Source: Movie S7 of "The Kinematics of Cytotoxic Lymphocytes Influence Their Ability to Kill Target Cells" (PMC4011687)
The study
The authors co-culture mouse cytotoxic CD8+ T cells with primary skin keratinocytes from newborn mice and use long time-lapse microscopy to follow T cell movement, cell-to-cell contact and cell death.

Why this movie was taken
It is an example co-culture of OT-1 T cells, whose receptor recognises the ovalbumin peptide SIINFEKL, with keratinocytes loaded with that peptide. The caption gives 1 µg/ml; the text also cites this movie number for a tenfold higher dose, so the dose is unsure. T cells carry nuclear EGFP (green) and are about 7 µm across; keratinocytes are larger and unlabelled. A dye in the medium (SR-FLIVO) turns red where caspase-3 is active, a sign of apoptosis. A few fibroblasts may contaminate such cultures. Single panel, transmitted light merged with green and red fluorescence; the microscope used is not stated for this movie. The printed clock runs from 0 to 30 h over 100 frames, about 18 min apart if evenly spaced. Scale bar 50 µm.

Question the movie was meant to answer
How do the T cells move and contact peptide-loaded keratinocytes, and does either cell type become caspase-3 positive, and when?

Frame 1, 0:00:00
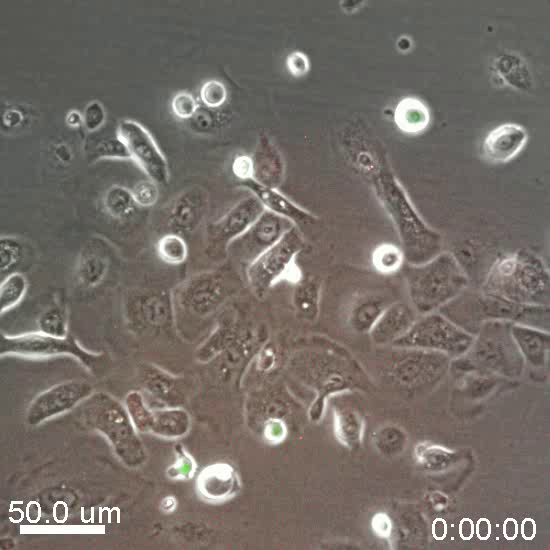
This culture pairs OT-1 cytotoxic T cells with the skin cells they can recognise. Keratinocytes display SIINFEKL on the MHC class I molecule H-2Kb; a T cell crawls, samples surfaces, and normally stops when its receptor engages that complex. From other work, an effector T cell then delivers perforin and granzymes, or engages Fas, driving caspase-3 activation in the target. Strong stimulation can also kill the T cell itself, so SR-FLIVO must be followed in both partners.

At the start, the keratinocytes are mostly alive and attached: they are spread thin with visible nuclei, and many abut in a loose, incomplete sheet. Others are elongated, some possibly contaminating fibroblasts, and several unlabelled cells are rounded and phase-bright, either poorly attached, dividing or dying.

T cells are scarce, with three clear EGFP nuclei. One is round and lies apart from any spread keratinocyte; one sits over or against a keratinocyte; the third has an irregular, drawn-out shape suggesting active crawling, beside a large rounded cell. A single frame cannot separate a passing touch from a stable synapse. No T cell is clearly caspase-3 positive. A few unlabelled cells look faintly red, probably background death from culture, though the diffuse red haze makes weak signal uncertain.

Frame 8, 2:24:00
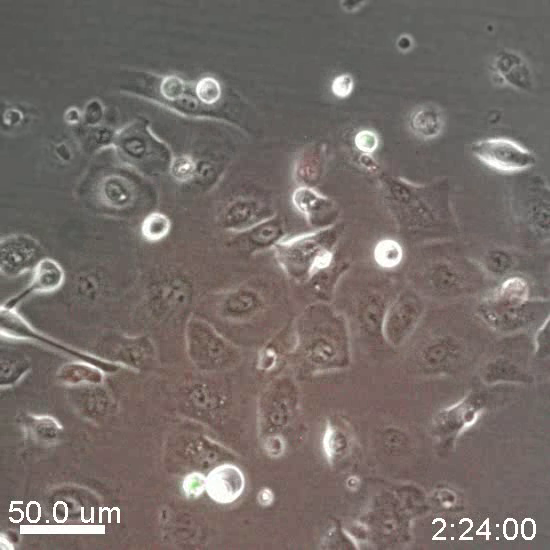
The T cells are now behaving in two ways: one keeps crawling, while another settles onto a partner. The crawler is a fourth T cell beside the faintly red keratinocyte, its EGFP evident by 0:18. It crosses that keratinocyte, then leaves between 1:30 and 2:06, so the encounter was transient. The keratinocyte was already faintly red at the start, so its death cannot be credited to this contact.

The drawn-out T cell closes on the large rounded cell, touches it by 0:54 and stays for about an hour and a half. That suggests receptor-driven arrest, though the partner shows no clear SR-FLIVO.

The other two EGFP-bearing cells stay put, then lose EGFP and phase-brightness between 1:30 and 2:06, leaving dim, granular remnants, one of them stuck to the edge of a spread keratinocyte. Probably their membranes failed and the reporter leaked out; no strong SR-FLIVO accompanies this, so apoptosis is unproven. Meanwhile most keratinocytes remain attached, shifting and spreading, so there is no widespread killing yet.

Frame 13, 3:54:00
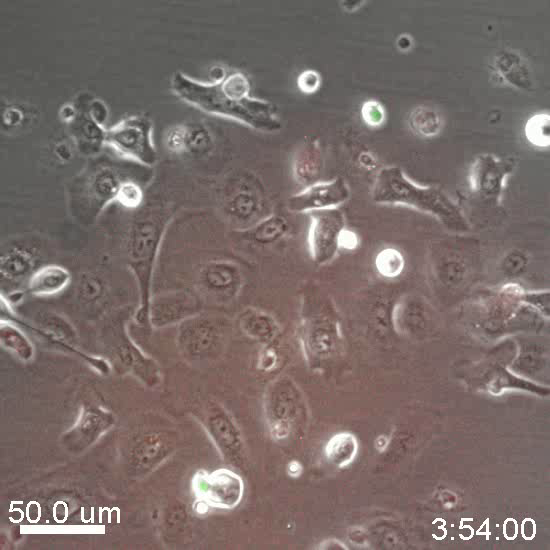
The two remaining T cells still behave differently. One parts briefly from its large rounded partner at 2:42, is back against it at 3:00 and then flattens along its surface. Renewed, tighter contact after a gap supports recognition more than a chance touch. The partner loses its smooth round outline, and a small bright body, close to T cell size but without EGFP, appears beside the pair by 3:36. This could be a bleb, debris or a small attached cell, and the partner may be attempting to spread; no clear SR-FLIVO signal marks caspase-3 activation. The other T cell touches the small, already faintly red remnant around 3:00, changes shape repeatedly, then moves off, so it is still searching.

Keratinocytes away from T cells remodel too: several contract and elongate, and a spindle-shaped cell rounds up by 3:18 and shifts away, detaching or perhaps entering mitosis. Rounding alone therefore does not indicate killing. One red-containing cell crawls roughly 35 µm, so its signal may be engulfed debris or retained dye.

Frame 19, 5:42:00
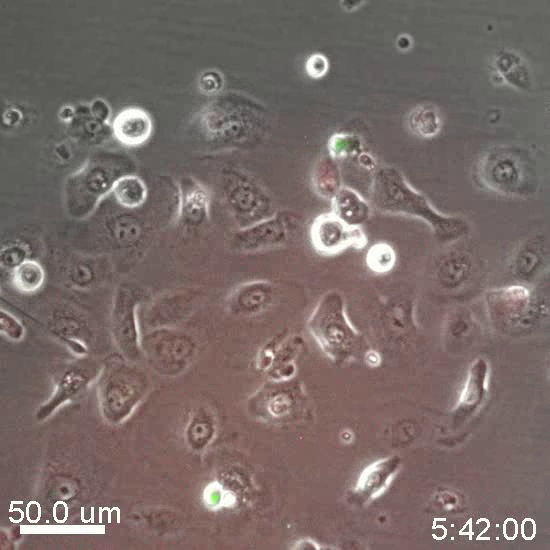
The cell held by the T cell respreads: between 4:48 and 5:06 it abruptly loses its phase-bright rim and flattens from about 25 to about 40 µm across, with a thin, curved margin advancing beyond its old outline. Re-adhesion is the best reading, because a ruptured cell would leave a remnant with no advancing edge; no clear SR-FLIVO signal appears. About four hours after first touch, the T cell is still beside it with nuclear EGFP intact, so this contact has not visibly killed the partner.

The other T cell remains compact until about 5:06, then elongates and returns to the red-containing cells, having moved less than 30 µm. It is again probing.

The remnant of the first T cell lost gains faint SR-FLIVO signal from about 4:12. Delayed caspase-3 activation is possible, but dye binding in an already dead cell would look the same.

Away from T cells, three keratinocytes round up, so rounding still cannot be scored as killing. In the upper part of the culture, a round body riding on an elongated cell loses its outline as that cell broadens around a faintly red inclusion, perhaps engulfment or mere overlap.

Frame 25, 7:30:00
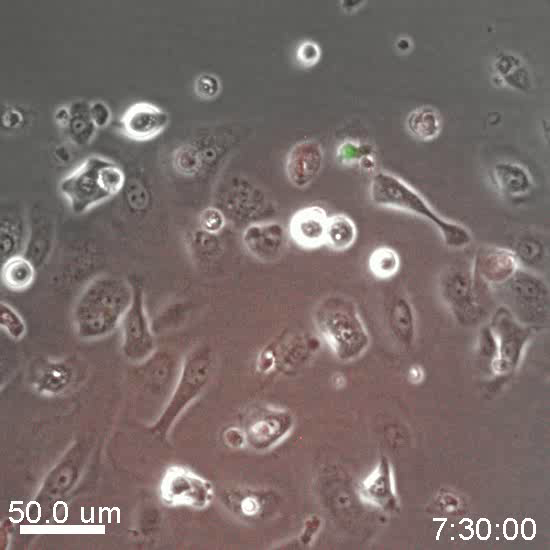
The long contact ends with loss of the T cell, not of its partner: nuclear EGFP holds until 6:36, fades at 6:54 and is gone by 7:12, about six hours after first touch. The T cell probably died and leaked its reporter, with no clear SR-FLIVO signal; whether engagement caused this is unknown. The partner, still carrying the small phase-bright body, looks flat and spread, which supports respreading.

The two T cells lost earlier now give a delayed readout. The larger remnant is distinctly SR-FLIVO-positive by 6:36, and the T cell-sized one, carried on a living keratinocyte, becomes faintly red by 7:30. This suggests apoptosis in the T cells, but both lost EGFP hours earlier, so late dye trapping is not excluded.

The last EGFP-bearing T cell barely moves, losing its bright rim and becoming irregular, perhaps an early sign of damage. The neighbouring red-containing cell separates from it by 6:18.

A keratinocyte beside the lost T cell rounds up by 6:18, then turns lobed and blebbed at 7:30: division or injury are both possible. Away from T cells, another keratinocyte contracts and forms large blebs or vacuoles. The upper red inclusion lies beside its host's nucleus, within the cell or on top of it.

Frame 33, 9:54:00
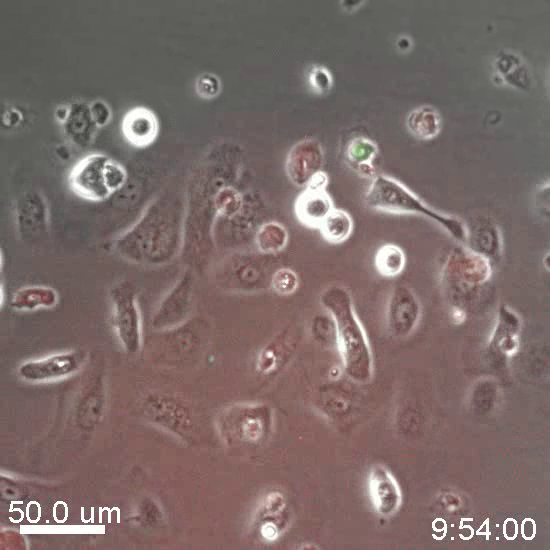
The last visible T cell holds its irregular shape until about 9:00, then by 9:36 shortens into a bright-rimmed oval with its nuclear EGFP retained, so it is not yet lost. It barely travels, staying beside the small reddish body and a spindle-shaped cell whose form hardly changes. This could be adhesion to debris rather than a synapse.

The clearest unlabelled death candidate lies away from it. The vacuolated keratinocyte shrinks from roughly 23 to 17 µm and becomes a compact, faintly red sphere by 9:18, consistent with caspase-3 activation. No EGFP-positive T cell touches it; a small red body reaches it only at 9:36, after it turned red.

The remnant of the T cell lost on a keratinocyte also reddens further, riding on its living carrier, so T cell death now has an SR-FLIVO signature in this field.

The blebbed keratinocyte beside the other lost T cell flattens by 8:24 and crawls away as one granular cell, so its contraction was reversible. A reddish remnant drifts onto the former partner, so red there is not evidence of new caspase activity. The upper inclusion travels with its elongating host, which shows attachment but does not prove engulfment.

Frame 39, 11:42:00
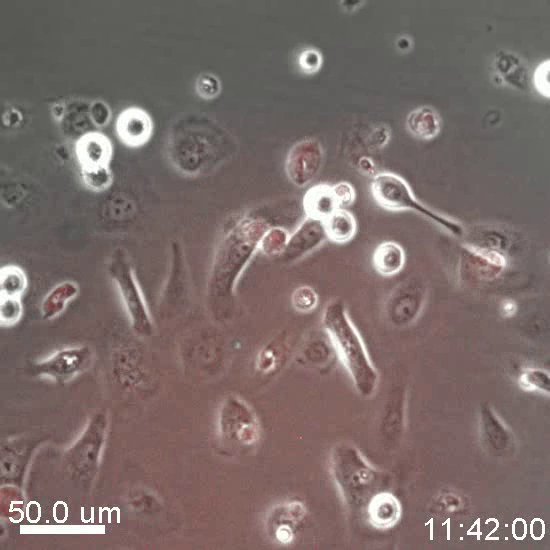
The last visible T cell is now lost. It rounds up by about 10:30 and swells, its EGFP filling a broader disc by 10:48 (about 13.5 µm, up from 10-11 µm) and paling by 11:06; by 11:24 the reporter is gone, leaving a pale granular remnant. Swelling before sudden loss suggests that the nucleus and then the membrane failed and EGFP leaked out, more like lytic death than apoptotic shrinkage. The remnant shows no clear SR-FLIVO signal, so the form of death is unproven. By contrast, the two T cells lost earlier keep their red signal. No EGFP-positive T cell remains here.

Over the same period, the neighbouring spindle cell pulls its body into a phase-bright teardrop with a thin tail. A late effect of T cell contact is possible, but a keratinocyte with no visible T cell contact also rounds up by 11:24.

Most attached keratinocytes remain active. One crawls about 55 µm, and another picks up a small phase-bright particle and carries it roughly as far, suggesting adhesion or uptake of debris. The host with the upper inclusion elongates and still carries it.

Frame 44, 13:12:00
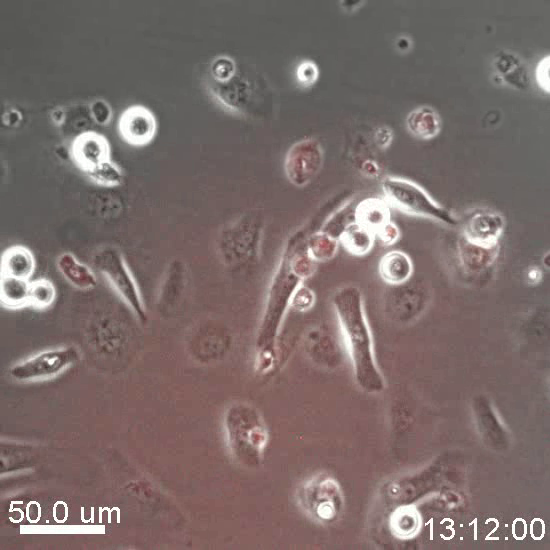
With no EGFP-positive T cell visible, this interval shows what the keratinocytes do without visible T cell contact: most attached cells keep crawling and reshaping. The spindle cell once beside the last T cell shortens its tail and flattens back into a spindle by 13:12. Its teardrop contraction was therefore reversible, which weakens my suggestion of a late killing effect.

The host with the upper inclusion slides off a thin neighbour and becomes part of a strikingly long, thin strand; a second cell may be aligned with it. Two red bodies lie along the strand: the carried inclusion and the keratinocyte that had shrunk and turned red by 9:18, now probably stuck to the strand's surface.

Beside a granular reddish cell, an attached neighbour rounds up and becomes lobed between 12:36 and 13:12, without clear new SR-FLIVO signal.

Caspase-positive material still increases. The T cell remnant riding on a keratinocyte becomes strongly red by 13:12, and a small body of about T cell size, attached to a large rounded keratinocyte in the crowded cluster, is clearly red at 13:12. That body has no EGFP, so it could be debris or a T cell that had lost its reporter.

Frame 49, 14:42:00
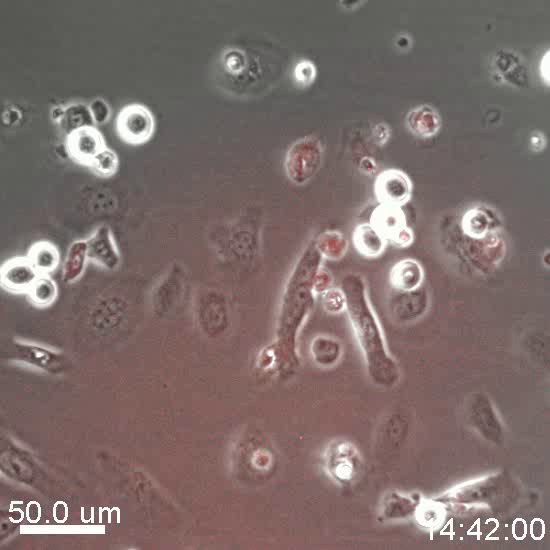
The unlabelled cells keep changing between spread, contracted and rounded states with no EGFP-positive T cell visible, so these events cannot be scored as T cell killing. The spindle cell near the last T cell's remnant contracts again, drawing in its tail by 13:48 and becoming a phase-bright sphere by 14:42. Detachment, mitotic entry or late injury remain possible; it shows no clear SR-FLIVO signal.

A better injury candidate is the flat cell between the two long cells. It breaks into dark lobes by 13:48, then condenses into a compact ball about 16 µm across, probably apoptotic shrinkage, though caspase-3 activation is not evident. By contrast, the keratinocyte that looked lobed at 13:12 is probably respreading beneath a rounded body.

The long strand withdraws its thin upper end, and its two red bodies now sit at the cell's margin. That weakens my engulfment reading: they may be stuck to the surface.

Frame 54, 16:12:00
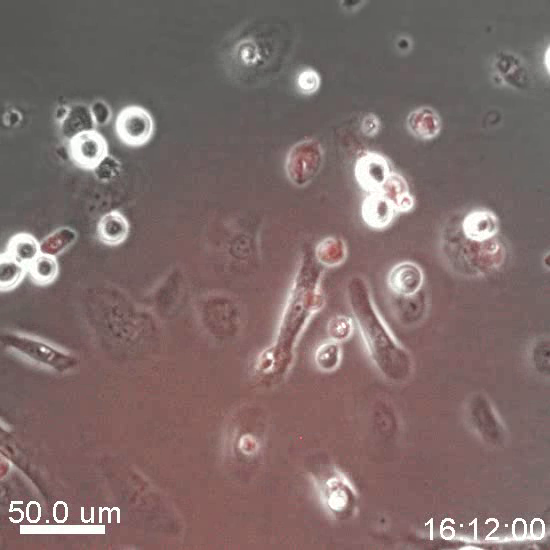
A rounded, unlabelled cell in the middle of the crowded cluster, probably a keratinocyte, now gives the clearest death event so far. It is intensely phase-bright at 15:00, but by 15:18 has lost that refractility and become granular, with new SR-FLIVO signal that persists as it appears to shrink. Caspase-3 activation with failing membrane integrity is likely, though a ruptured cell could also trap dye nonspecifically. No EGFP-positive T cell touches it, but the small, T cell-sized body on its surface was there before and was already red. If that body was a T cell that had lost its EGFP, this would be delayed contact killing; if debris, background death. The movie cannot decide. Its two rounded neighbours stay bright.

A small cell in the upper-left cluster also loses its bright rim, between 15:36 and 15:54, but turns dark and granular without clear SR-FLIVO, so cells here do not all die with the same readout.

The keratinocyte that had held the longest T cell contact is still alive: it elongates and keeps crawling with its two passengers. An angular cell rounds up by 15:18 as its red neighbour separates, while the shrunken cell between the long cells stays compact without clear caspase signal.

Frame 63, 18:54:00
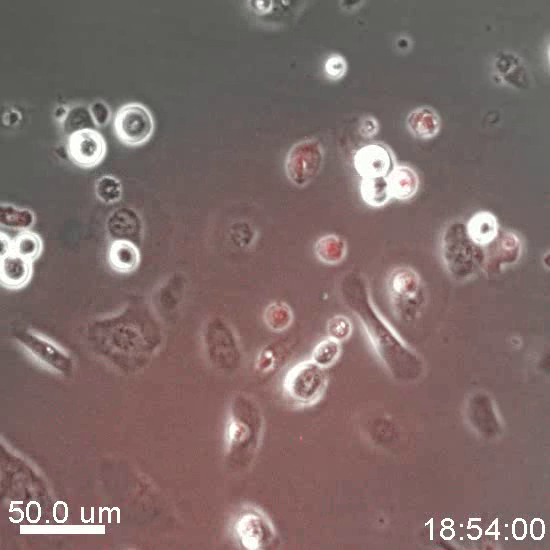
The clearest new death event is in the rounded body resting on a flat keratinocyte beside the spindle-shaped cell. It is still bright-rimmed at 16:30, but by 16:48 it has lost much of that rim and gained SR-FLIVO signal, which persists. Caspase-3 activation is likely, although dye trapping is possible. No EGFP-positive T cell touches it, so T cell killing cannot be assigned. A tiny EGFP-like speck appears nearby by 17:06, but it is smaller than a T cell and motionless, probably debris.

The long strand cell shortens, re-extends, then collapses between 17:06 and 17:24 into a lobed body that is rounded by 18:00. Strong contraction after losing adhesion probably drives this; injury is also possible. Both red bodies stay behind, so I now drop engulfment: they were most likely stuck to its surface.

The red cell in the crowded cluster looks compact and bright-rimmed again, weakening my membrane-failure reading. The former partner of the long T cell contact pulls in its extensions and crawls to the lower edge by 18:54 without clear SR-FLIVO signal of its own, so it has survived more than eleven hours after that contact ended. One other keratinocyte contracts against a rounded neighbour.

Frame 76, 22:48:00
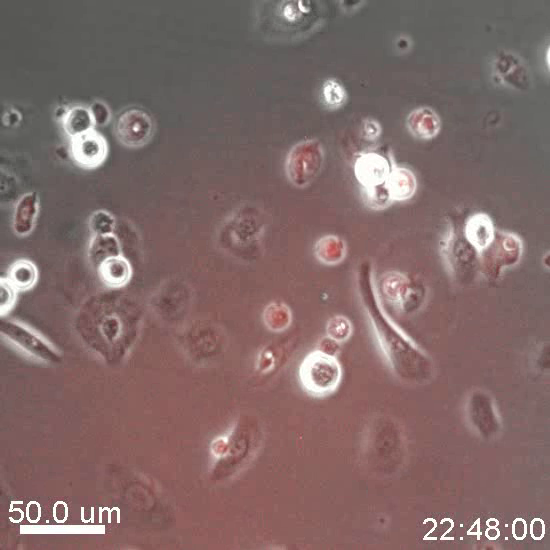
Unlabelled cells keep dying with no EGFP-positive T cell in view; the tiny EGFP-like speck stays put, supporting debris. The clearest case is a large rounded cell, about 20 µm and so probably a keratinocyte, in the upper-left cluster. It gradually loses its phase-bright rim by 20:42 and gains lasting SR-FLIVO signal, faint at 21:18 and clear at 21:36. Caspase-3 activation is likely, but dye entering an already leaking cell would give the same order.

A second cell fails in the crowded cluster: the lower bright neighbour of the red cell loses its rim between 21:36 and 21:54 and stays granular, with no clear SR-FLIVO signal yet. In the central chain, the middle cell dims by 22:12 and shrinks to a reddish remnant by 22:48. Background death or delayed injury from lost T cells could explain these.

Rim loss alone is not proof of death: a dim neighbour of the large cell becomes bright-rimmed again. A round cell lower down extends a thin tail by 20:06 and withdraws it by 22:48, so it is still alive and trying to spread.

Several attached keratinocytes spread or crawl; one shifts under its red passenger, the old T cell remnant, which ends up at its margin.

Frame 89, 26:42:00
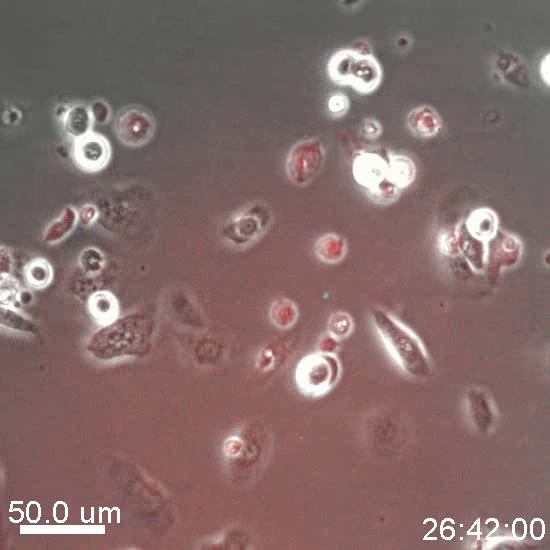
Surviving attached cells remain motile and may still proliferate, with no EGFP-positive T cell in view. The flat cell at the upper edge crawls down to a small bright body, rounds up by 26:06, and forms two joined, phase-bright lobes by 26:42. Mitosis entering cytokinesis would fit this speed, but it already carried bright bodies, so an attached neighbour or injury blebbing is also possible.

Crawling cells also redistribute the dead. A keratinocyte enters at the left, passes the elongated red body by 24:54, then spreads beyond it, leaving that body displaced. A carrier cell and its red passenger travel about 40 µm to the right-hand cluster by 25:30, so red there is not new caspase-3 activation.

The central chain's middle remnant flattens into granular material, supporting death. A round cell at the left edge becomes granular by 25:30 without clear SR-FLIVO signal of its own, probably failing. The long cell withdraws its tail, shortening from roughly 75 to 50 µm.

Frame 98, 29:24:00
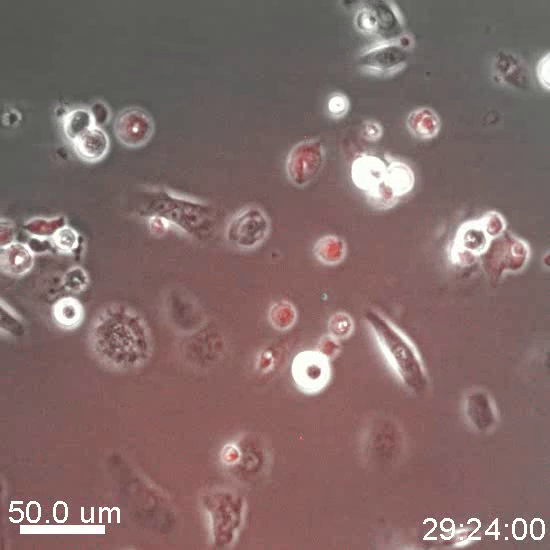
Attached cells keep moving and probably still divide, with no EGFP-positive T cell in view. The two joined lobes at the upper edge become irregular by 27:18, then separate into two spreading, nucleated cells by 29:06. That favours completed cytokinesis over injury blebbing, though a second cell entering from the edge is not excluded.

One keratinocyte crawls about 30 µm and elongates, dragging its small red body while the elongated red one stays behind; red again travels with debris.

Injury continues too. A granular keratinocyte on the left rounds into a disc by 27:18, its margin studded with dark vesicles or blebs that persist to 29:24. This suggests stress or early death, without clear SR-FLIVO signal. In the upper-left cluster, the bright round cell loses its rim between 27:54 and 28:30 and turns granular, with at most faint red, so its death is unproven. By contrast, the large rounded cell in the central chain loses its side bulge by 27:36, staying bright-rimmed and probably alive.

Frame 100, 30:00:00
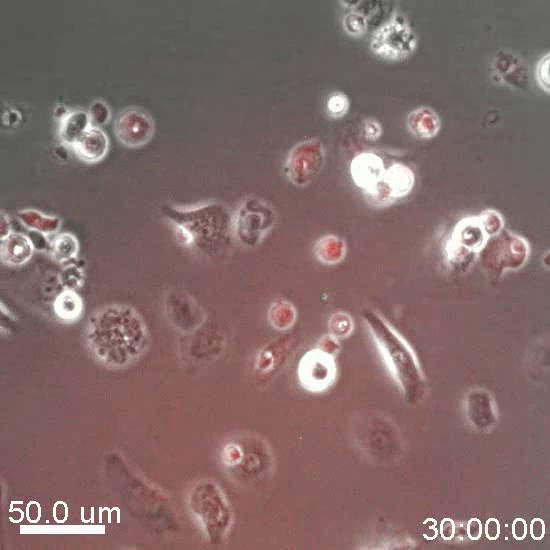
The most abrupt event is the collapse of one of the two cells that probably arose by division at the upper edge. It is spread and angular, with a clear nucleus, at 29:42, but by 30:00 it is a compact, bright mass studded with small blebs. Strong actomyosin contraction, as in early apoptosis, is likely, but there is no clear SR-FLIVO signal and the blebbing could still be reversible. Its sister also looks lobed and dark, so both may be injured; no EGFP-positive T cell touches either.

The keratinocyte carrying a small red body moves it about 15 µm and meets an oval neighbour. That neighbour puts out a point at 29:42 and withdraws it by 30:00, perhaps in response to contact. The vesicle-studded disc persists.

Overall, all four T cells lost EGFP by 11:24. Two of their remnants became SR-FLIVO-positive hours after reporter loss and are still red, so caspase-linked T cell death is likely here. The keratinocyte held longest by a T cell survived that contact. Most unlabelled cells that turned red had no visible T cell contact, although one carried a small red body of T cell size. This field therefore shows T cell loss more clearly than T cell killing of keratinocytes.

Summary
OT-1 T cells crawl, probe and sometimes arrest on peptide-bearing keratinocytes. From other work, receptor engagement can trigger perforin/granzyme or Fas killing and activate caspase-3. Here four EGFP-positive T cells meet a loose, mostly living sheet. Two stay put and lose EGFP between 1:30 and 2:06; their remnants become SR-FLIVO-positive later, the larger from about 4:12 and the T cell-sized one from about 7:12, strongly by 13:12. A third engages a large rounded partner from 0:54, with a brief gap at 2:42, and loses EGFP at 6:54–7:12. The partner respreads at 5:06 and keeps crawling until it reaches the field edge around 19:00. The fourth probes red-containing cells, swells at 10:30–10:48 and is gone by 11:24, without clear SR-FLIVO signal.

The sheet becomes sparse, with crawling single cells and rounded clusters. Several unlabelled cells become SR-FLIVO-positive, notably at 9:18, 15:18, 16:48 and 21:36, while others round up and respread. A probable division finishes by 29:06, and one presumed daughter contracts and blebs at 30:00.

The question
The movie answers partly. T cell behaviour is clear but rests on four cells: brief probing (0:18–2:06), one contact of about six hours (0:54–7:12) and slow repeated contacts (3:00–11:06). No T cell was clearly caspase-3 positive while it kept EGFP, but two remnants turned red hours after losing it, so T cells probably do become positive, late. Unlabelled cells, probably keratinocytes, also become positive, most with no visible T cell contact.

The longest contact did not kill its partner. In later work with the same kind of culture, keratinocyte death followed a lag, perforin-competent T cells killed E7-expressing keratinocytes after about 13 h of attachment on average, and under 7% of keratinocytes died over 30 h without T cells or without peptide (PMC5814191). A six-hour contact may therefore have been too short. In the companion T cell-free movie few cells newly turn red. The deaths here may thus exceed background, but density and imaging differ, the red haze brightens, and the peptide dose is uncertain. Three cases could involve T cells: the contacted cell that was already faintly red, the large remnant of the first EGFP signal, and the clustered cell at 15:18 with a small red body attached. None proves killing.

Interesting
1. The first isolated EGFP nucleus sits in a rounded body whose remnant, about 18 µm across, is larger than the other T cell remnants. A T cell may have been attached to, or inside, a keratinocyte that died with it. Confidence is low to moderate; a large, swollen T cell or late dye trapping could mimic this. Confocal imaging with a keratinocyte membrane label and a membrane-integrity dye would test it.

2. Small bodies of about T cell size, without EGFP, sit on keratinocytes; one is red by 13:12, about two hours before its large neighbour. If they are T cells that lost their reporter, contacts are undercounted. Confidence is low. A constitutive T cell membrane dye would test it.

3. Crawling keratinocytes carry red bodies up to about 40 µm, and one of these is a T cell remnant followed from its EGFP-positive state. Caspase-positive material can therefore arrive on living cells. Movement is well supported; uptake is not. A pH-sensitive debris dye would distinguish adhesion from engulfment.

4. Rounding, blebbing and granularity often reverse, as when the spindle cell respreads by 13:12. Probably adhesion and contractility fluctuate as the sheet disperses. I am confident about the reversibility, not the cause. Myosin II inhibition and E-cadherin imaging would test this.

